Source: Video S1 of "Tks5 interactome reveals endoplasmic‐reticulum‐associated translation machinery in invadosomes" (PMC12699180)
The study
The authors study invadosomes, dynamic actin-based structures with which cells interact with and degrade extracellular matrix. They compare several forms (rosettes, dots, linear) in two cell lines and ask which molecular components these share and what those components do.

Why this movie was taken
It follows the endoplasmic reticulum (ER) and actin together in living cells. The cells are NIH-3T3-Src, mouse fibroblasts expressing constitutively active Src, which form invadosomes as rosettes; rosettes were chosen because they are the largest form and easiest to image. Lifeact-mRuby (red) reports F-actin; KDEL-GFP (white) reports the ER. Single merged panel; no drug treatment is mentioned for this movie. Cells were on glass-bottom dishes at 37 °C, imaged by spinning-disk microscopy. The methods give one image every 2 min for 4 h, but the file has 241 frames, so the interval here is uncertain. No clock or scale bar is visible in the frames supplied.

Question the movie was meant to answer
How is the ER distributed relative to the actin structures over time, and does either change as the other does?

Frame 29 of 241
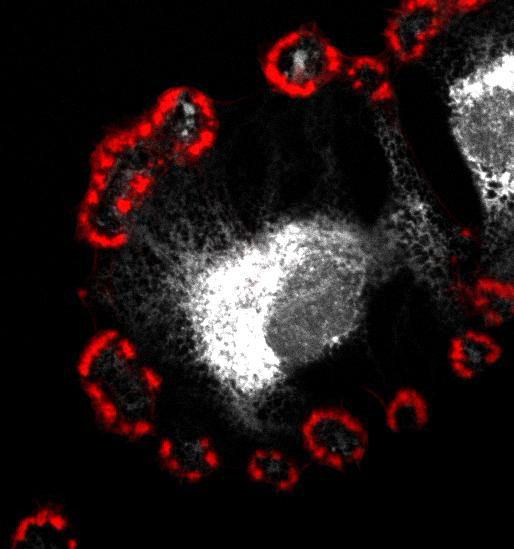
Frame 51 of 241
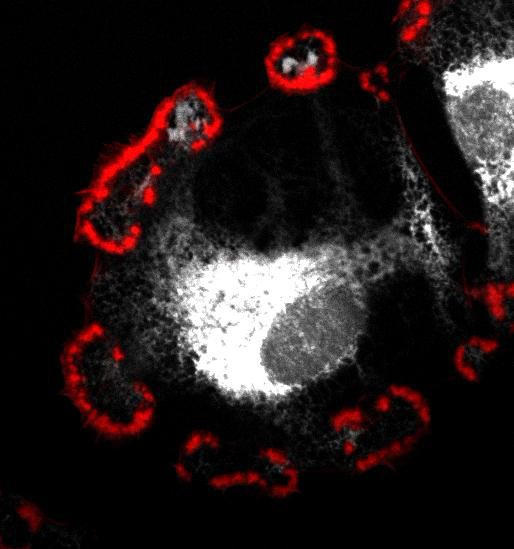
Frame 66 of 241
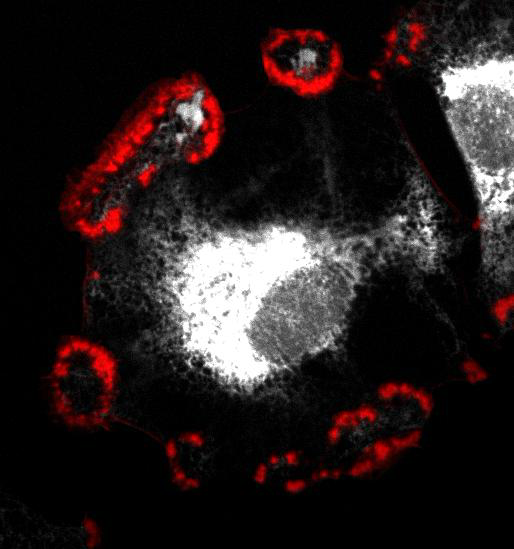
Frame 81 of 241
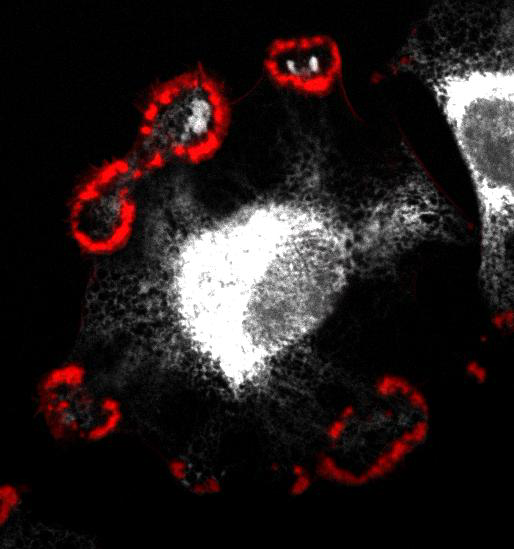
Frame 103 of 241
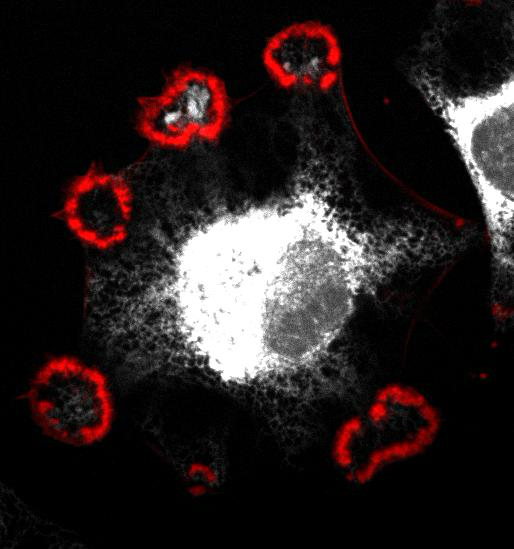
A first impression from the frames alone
One rosette lineage keeps an unusually bright ER mass through division, opening and reshaping. Seen: a compact ER mass, far brighter than the mesh in most other rosettes, forms by about frame 28. It stays with the upper lobe when the long rosette divides (81-90), then cycles through clumps, a rod (176-189), strands and an outer-end cap (234-241). The sister mostly holds fine mesh. Inference: this may be a distinct ER domain such as stacked sheets, a tubule tangle or a whorl, inherited by one daughter and giving rosettes different identities. A locally thick core is a plainer explanation.

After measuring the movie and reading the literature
Bright ER core outlasts one rosette's division
In one cell, a bright clump of endoplasmic reticulum stayed inside one ring-shaped actin structure for over 200 frames and went to one half when that ring split (seen once), but a neighbouring ring gained and then lost a similar clump and survived, so the clump looks more like a reversible local pile-up than a fixed identity.

This rests on one cell and one fission. No volume marker, FRAP or EM of this core exists here, so the nature of the bright mass is untested.

The bright ER mass is real. In the upper lobe of the long rosette it rises out of ordinary mesh by about frame 28 and is still there at frame 241, at every brightness cut-off tried. When the ring pinches apart at frames 81-83, the mass is already packed into the upper end, so the upper daughter keeps it and the lower receives mesh. Briefly the upper ring gapes, the mass bulges through, and the ring recloses. Afterwards this lumen is the brightest measured in 157 of 158 frames.

The stronger picture, one privileged lineage, does not hold. Three of ten tracks hold a bright run of at least ten frames. The top rosette builds its mass slightly earlier, is generally brighter until the mid-50s, and loses it around frames 97-106, keeping fine mesh. The sister brightens near frame 182. What sets the upper daughter apart is how long and strongly it holds the state. The "cycle" is irregular reshaping; mass shape follows ring shape in this rosette but not in the other two.

The plainest reading is the known ER column in the core. Fixed-cell work describes ER reaching the rosette centre from above, and the source paper's line scan through this core does not exceed perinuclear ER. A dense or tall plug of ordinary ER, left on one side of the neck by position, explains most of the data; its unusual duration is unexplained. Stacked sheets or a whorl remain possible. Clipping makes ratios nominal.

Figure 5A shows this cell and core and the text reports ER enrichment; the passages and figures examined do not treat rosette differences or ER at fission. Rosette fission is published; I found no paper on ER partition during it.

A side result may be more useful. Videos S3a and S3b are crops of this movie. S3a, used to show that ER maintains a rosette, stops at frame 100. Then the top rosette's mean core ER is 13.0 (frames 106-130), down from 43.6 (41-60), while mean actin is 110.7 against 97.9; across the movie the two correlate negatively (rho -0.41), although their totals do not (0.02), and in the upper daughter they correlate positively (0.44). Core ER partly recovers, to 24.5 (161-200), and mesh remains, so a need for some ER is not refuted; for this one rosette, the bright mass was dispensable. Next: volume marker, photobleaching, CLEM of bright and mesh cores.

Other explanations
1. Distinct ER domain (stacked sheets, whorl, tubule tangle) conferring rosette identity: about 15%. For: compact, very persistent, one-sided at fission. Against: similar bright state lost by the neighbour and briefly acquired by the sister; opens into strands; the paper's CLEM shows ER tubules, though not in a chosen bright core. Tagged-protein overexpression can stack ER, so even stacks might be a reporter effect.
2. Pure volume or focus effect (taller cytoplasm, no enrichment): about 10%. For: no volume marker; red in the core is display-clipped (0-11.5) and cannot serve as one. Against whole-field defocus: neighbours change in opposite directions.
3. Non-ER GFP aggregate or vacuolar accumulation: about 4%. For: compact, bright. Against: opens into strands and mesh.
4. Display scaling, bleaching or splicing: about 1%. Against: checks.

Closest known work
Nearest: PMC12699180 (source, opened): same cell, same bright core, line-scanned. Left as new: its persistence, one-sided fate at one fission, and the neighbour's loss.
PMC5966458 (opened): fixed NIH-3T3-Src rosettes have ER concentrated in the centre, arriving as an extension from the top; static, no fission.
PMC5765046 (opened, passages): rosettes in Src-transformed fibroblasts arise by fission of a concave mother; same actin event, no ER in the passages returned.
PMC5599537 (opened, passages): ER calcium sensor STIM1 supports rosette maintenance; no bright core or fission in passages returned.
PMC2737311 (opened, passages): calnexin-induced stacked ER; bears on the stack/reporter rival only.
One search aimed at ER inheritance in rosette fission found nothing closer.

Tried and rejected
Global brightening as full cause: rejected (SW-left flat). Whole-field focus drift: disfavoured (neighbours change oppositely). Threshold choice: the persistence and the neighbour's loss hold at cut-offs 110-160; at 90, the top rosette exceeds 30 px in 2 of 135 later frames. Squeezing of a fixed ER amount: only partly fits (upper area against mean KDEL rho -0.40; sister -0.03; top +0.19). Ring shape as a general cause of mass shape: only in the upper daughter. S3a/S3b as replicates: rejected. Lifeact as volume control: unusable. First template match printed nothing and was replaced. Automatic segmentation merged structures in some pre-fission frames, so hand-seeded tracks were added.

